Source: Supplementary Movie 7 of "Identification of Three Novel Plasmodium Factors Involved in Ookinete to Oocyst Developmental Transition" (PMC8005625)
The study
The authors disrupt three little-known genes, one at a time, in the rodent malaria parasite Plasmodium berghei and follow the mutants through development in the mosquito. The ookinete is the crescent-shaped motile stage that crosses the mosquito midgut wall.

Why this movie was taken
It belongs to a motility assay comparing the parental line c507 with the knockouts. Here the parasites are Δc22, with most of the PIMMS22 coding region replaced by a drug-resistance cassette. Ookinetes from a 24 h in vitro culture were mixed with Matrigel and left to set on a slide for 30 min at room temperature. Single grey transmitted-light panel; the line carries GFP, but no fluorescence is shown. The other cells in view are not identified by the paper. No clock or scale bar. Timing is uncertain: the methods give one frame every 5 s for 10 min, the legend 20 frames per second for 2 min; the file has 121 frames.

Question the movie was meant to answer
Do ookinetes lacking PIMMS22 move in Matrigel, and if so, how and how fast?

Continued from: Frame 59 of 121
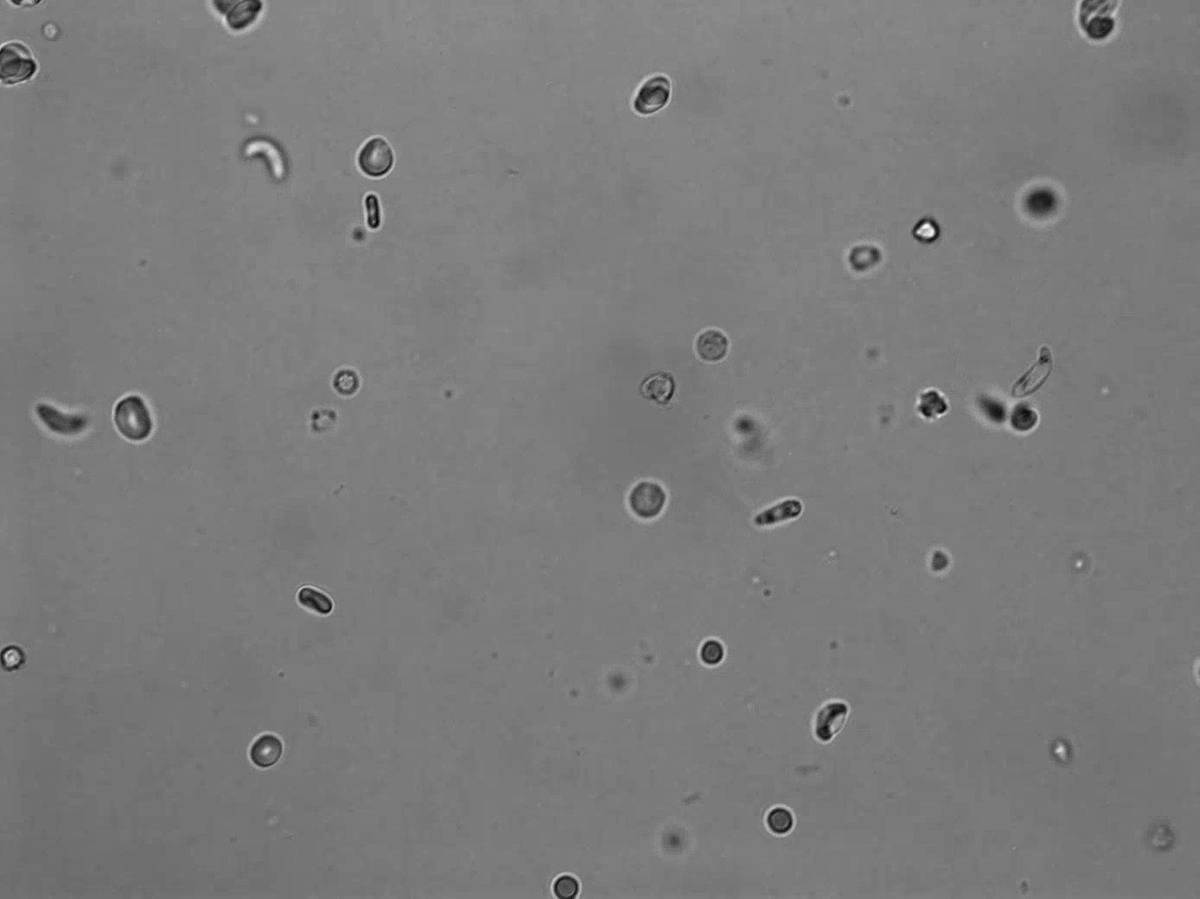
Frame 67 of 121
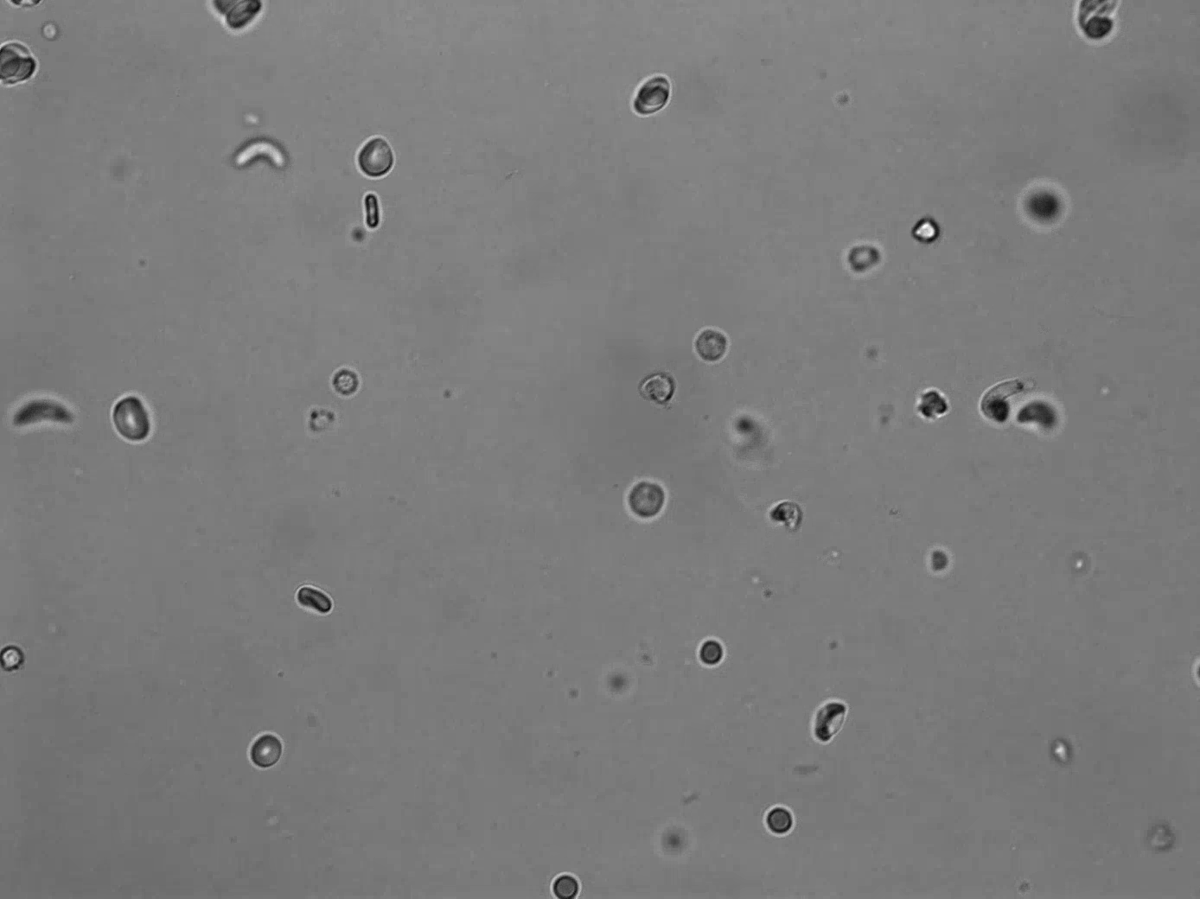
The free crescent that had become a dark disc now opens from one side into a bean and then a blurred crescent, which confirms that it had tipped end-on. Its neighbours are moving too: the slender lead Δc22 ookinete swings sharply, then advances toward the distorted cell while bending into an arc. It gains roughly 0.6 body length, about 10 µm/min at 5 s per frame and typical length. Its front crosses the blurred ookinete, which foreshortens into a dark spot, but focus differences leave contact unproven.

The dark-spotted mid-field ookinete shortens from the rear while its other end stays nearly fixed and curls down, probably leading the cell into depth. The ookinete by the large round cell flips its curvature while moving about 0.3 length farther away, as in rolling glide, and the isolated C-shaped one slides along its own arc. Most round cells stay put, so active motility, not drift, explains these different paths.

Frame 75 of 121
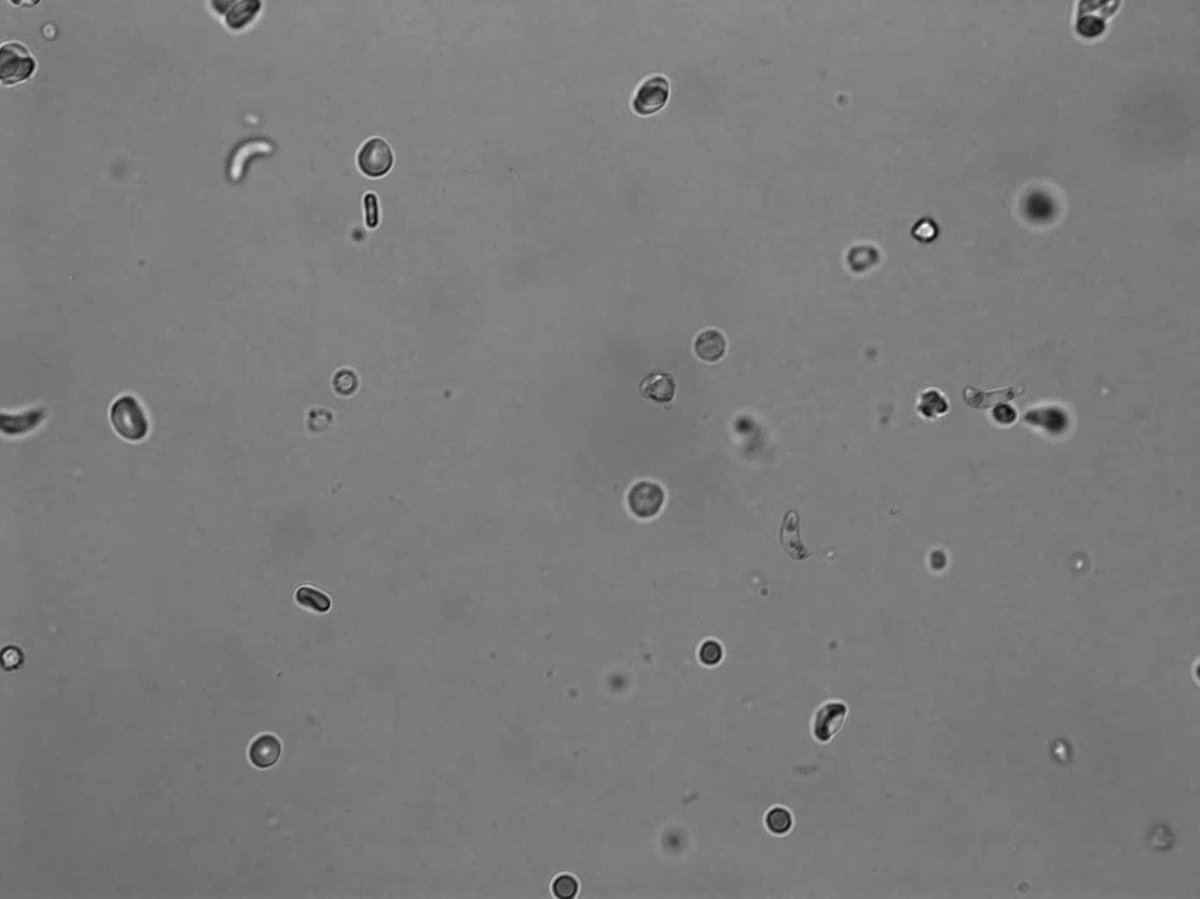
The Δc22 ookinetes keep gliding through changes of depth. The dark-spotted mid-field cell, which had shortened to a compact bean, extends away from its spotted end into a slender rod within a few frames, then hooks its far end round. It probably tipped out of plane and is levelling again; the early lengthening is mostly reorientation, so I would not read a speed from it.

The slender lead ookinete swings off the blurred ookinete it crossed and pushes its front about a third of a body length toward the distorted cell. The crossed ookinete stays behind as a compact disc, probably end-on, so the overlap did not tether the two cells. The lead cell's own dark spot moves forward with its tapered tail.

The ookinete by the large round cell starts to cross the field edge, its rear advancing about half a length, roughly 7–8 µm/min at 5 s per frame and typical length, while its curvature flips again. The isolated C-shaped one slides on round its arc. Two bean-shaped cells barely move; one was a round disc at the start that tipped onto its edge in the first minute, so these are probably red cells.

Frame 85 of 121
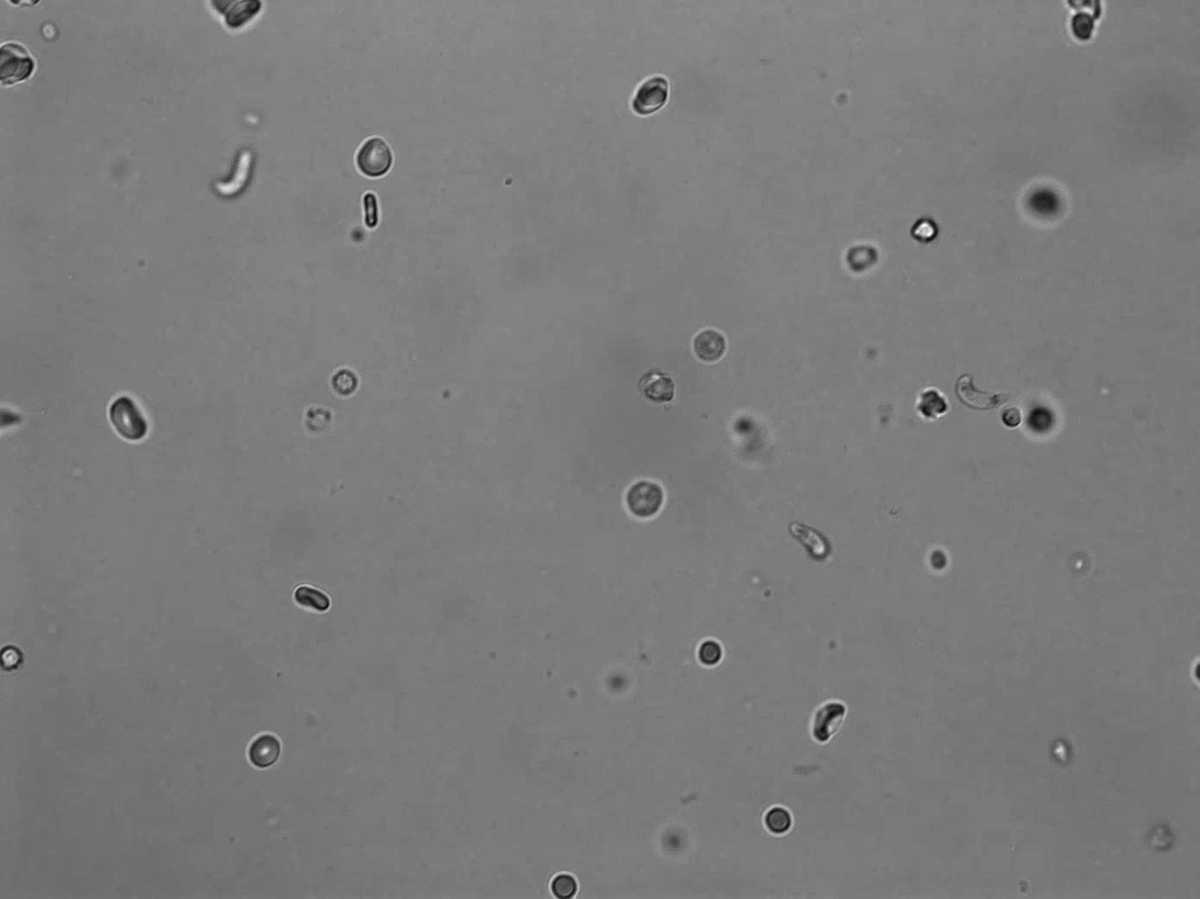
The slender lead Δc22 ookinete draws its whole length past the compact disc, with motor force still delivered along the body. Its dark spot, probably pigment, advances with the rear and keeps its distance from the tail, so the narrow part is the cell's own tapered posterior rather than a place in the gel. The front swells and hooks away meanwhile, probably rolling. Its rear gains about 0.3 length, roughly 4 µm/min at 5 s per frame and typical length.

The isolated C-shaped ookinete stops following its arc: it straightens, then hooks the opposite way while sliding forward about 0.4 length, consistent with a rigid crescent rolling as it glides. The dark-spotted cell swings its front about a third of a length while its rear follows less, its leading end thickening and brightening, probably heading into depth. The former free crescent, now blurred, withdraws its taper into a round disc, as if tipping end-on again.

The edge ookinete almost leaves view. The two bean-shaped cells still do not move, as expected of red cells lying on edge.

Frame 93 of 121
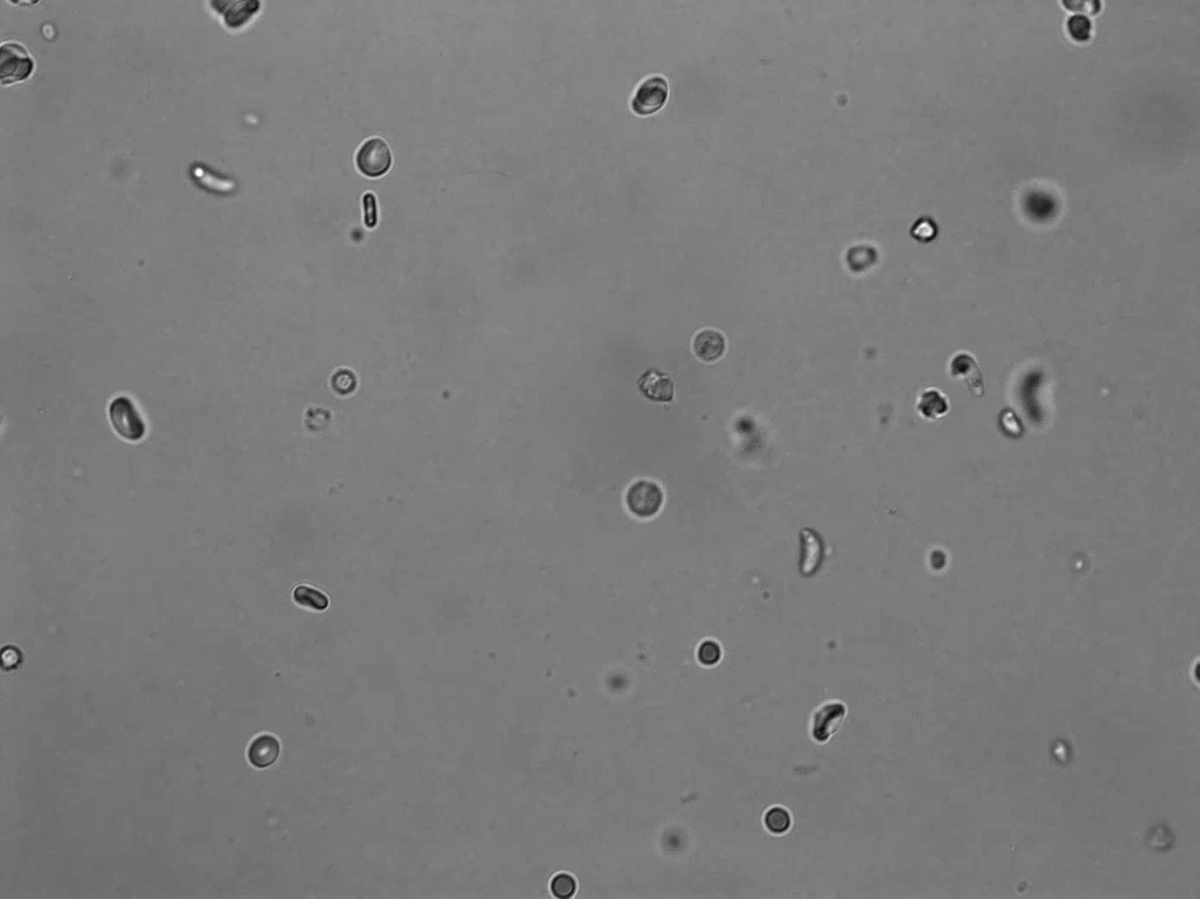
The Δc22 ookinetes are still gliding, now with much of their travel in depth. The slender lead cell straightens, then its front condenses into a dark disc while the pale body behind it shortens into a stub, and only late does its tail clearly leave the compact disc's side. The front has probably turned along the viewing axis, with the motor feeding the body after it; shrinkage alone would not explain this sequence.

Beside it, the former free crescent lengthens from its blurred round disc into a broad crescent within a few frames, strong support for an ookinete seen end-on last time. The compact disc then tilts into a bright oval; because it is the blurred ookinete the lead cell crossed earlier, this is an ookinete coming back from end-on.

The isolated ookinete unfolds through a U into a near rod, its rear following the arc. Its centre advances about 0.4 length, roughly 6 µm/min at 5 s per frame and typical length, so it is not slowing. The dark-spotted cell mainly swings and bends into a crescent, and the edge ookinete has left view.

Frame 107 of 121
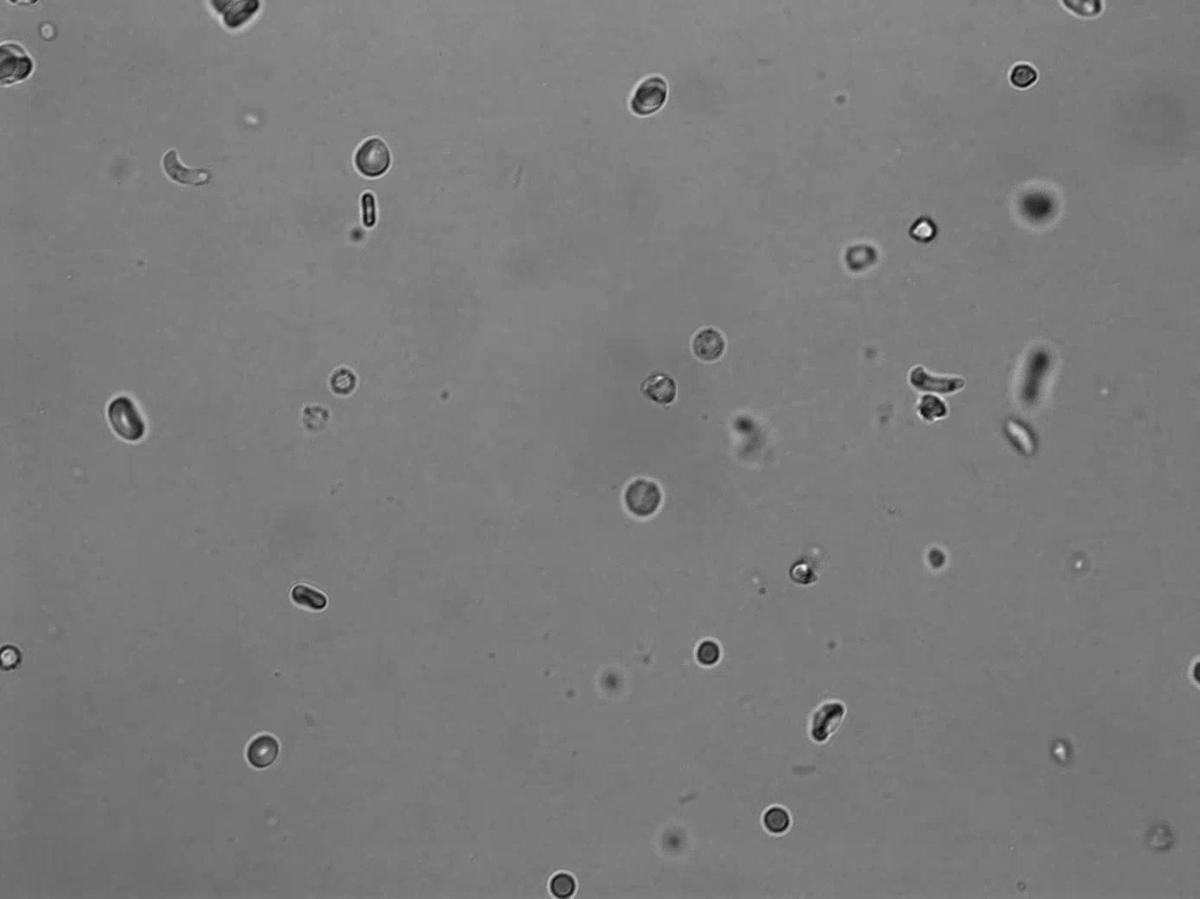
The slender lead Δc22 ookinete levels back into the focal plane, supporting the idea that its front had turned along the viewing axis. Its dark disc opens through a hook into a rod, then its front swells ahead of a tapered tail as it slides past the distorted cell. Its centre gains about half a body length, roughly 5 µm/min at 5 s per frame and typical length.

The isolated ookinete shrinks to a spot, then re-emerges as a crescent about half a length away, as expected for corkscrew gliding through depth. The dark-spotted cell does the first half only, straightening and then foreshortening to a compact ring, again tipping end-on. The former compact disc lengthens into a spindle as the ookinete levels out.

A round cell leaves its neighbour at the field edge and travels nearly three times its diameter while nearby cells stay put. It rolls as it goes and peaks near 12 µm/min, somewhat faster than the ookinetes. Round cells make similar solitary journeys in the parental c507 recording, so loss of PIMMS22 is not needed; a hidden ookinete may be pushing it, but nothing here shows that.

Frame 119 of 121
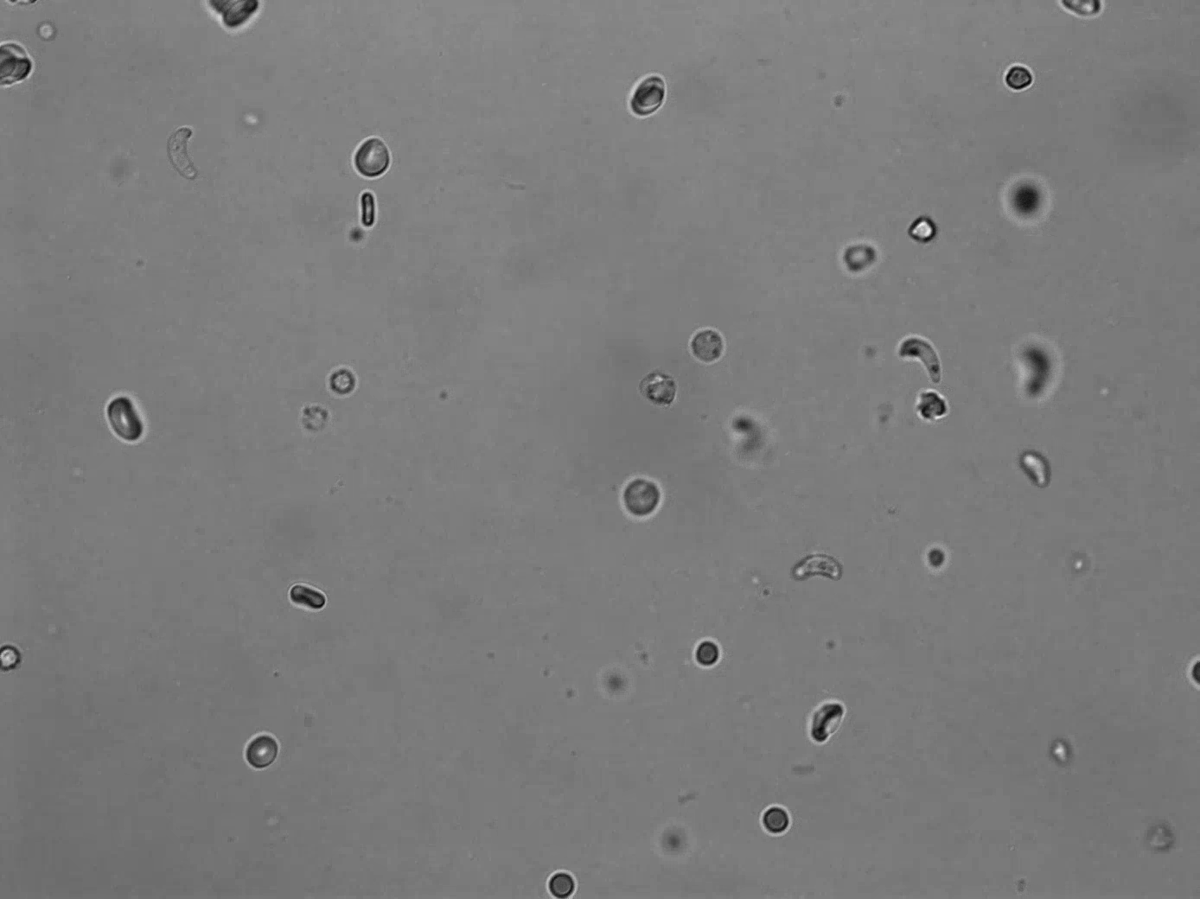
The Δc22 ookinetes are still gliding and turning near the end of the movie, so their motor and adhesins work without intact PIMMS22. The slender lead cell hooks its front away from the distorted cell, straightens, then bends the opposite way as its rear follows. This fits a fixed curve rolling as it advances. Its centre gains roughly half a body length, about 6 µm/min at 5 s per frame and typical length, with no sign of tiring.

The former compact disc, seen last as a spindle, shrinks to a bright spot and reopens as a bean about half a body length farther on, another ookinete passing through end-on. The dark-spotted cell opens from its compact ring into a crescent, confirming the tip out of plane. The isolated crescent slides round its own arc, and the blurred former free crescent mostly bends.

The round cell that left its neighbour has almost stopped, unlike the ookinetes. The dark round cell shifts again but has never opened into a crescent, so it is probably not an end-on ookinete. The two bean-shaped cells still do not move. Whether these speeds equal the parental line's needs the c507 movie.

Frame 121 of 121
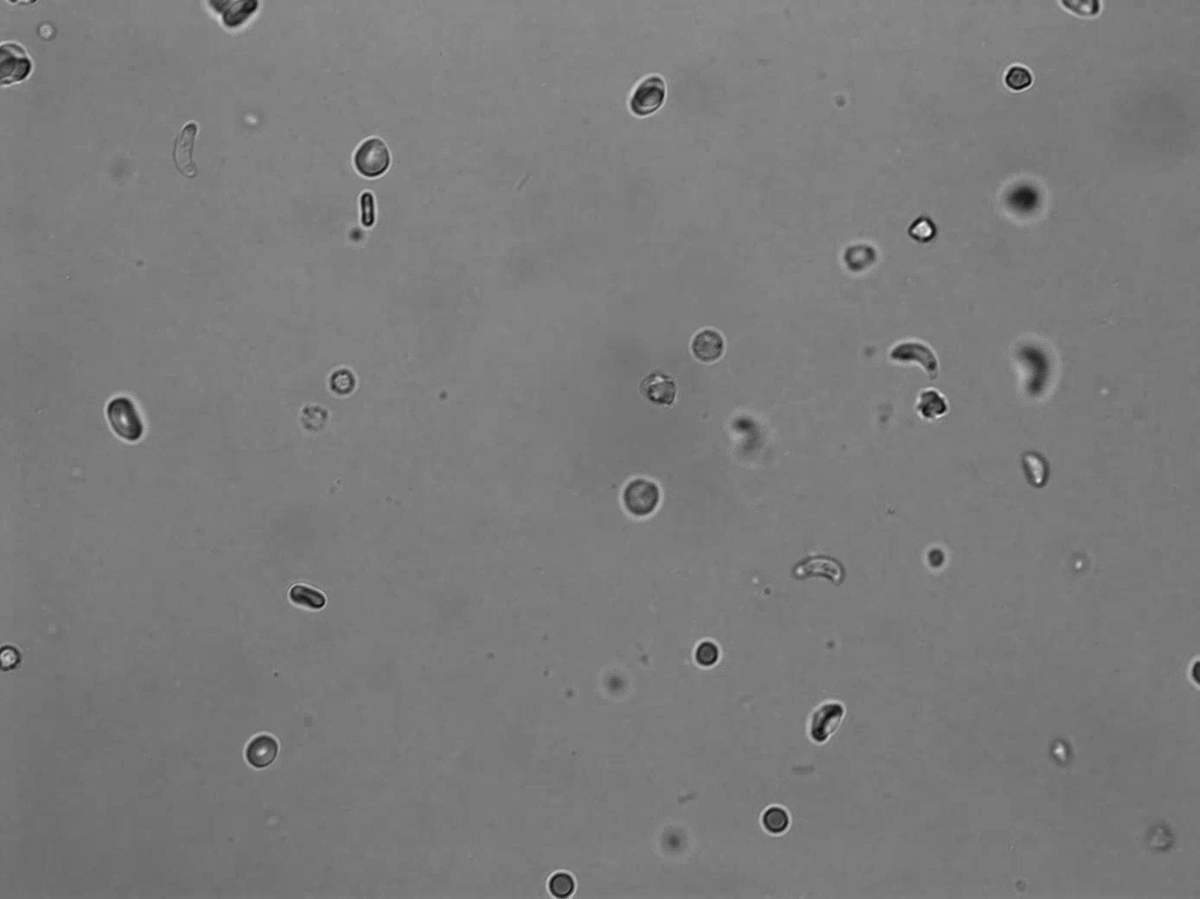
The Δc22 ookinetes are still gliding as the movie ends, with no late stall. Over these two intervals, the ookinete by the distorted cell pushes its front ahead about a fifth of a body length while its tail follows less, opening its hook into a broader arc. The isolated crescent straightens as its upper end swings round, the dark-spotted ookinete edges along its arc, and the former compact disc turns. Nearby round cells and the two bean-shaped cells stay put, so this is active motility.

Taken together, PIMMS22 is not required for ookinetes to elongate or to glide and probably corkscrew through Matrigel. Most estimates were 4–7 µm/min at 5 s per frame, against about 6–10 µm/min reported for normal ookinetes in Matrigel (PMC4286792, PMC3402405). If the legend's 2 min spans all 121 frames, they would be five times higher, implausibly fast, which favours 5 s. In the parental c507 recording a few ookinetes cover about 0.3–0.6 body length per minute, overlapping the 0.3–0.5 here, so a gross slowing is unlikely; a modest one needs many more cells. Any later defect, such as in crossing the midgut, cannot be judged here.

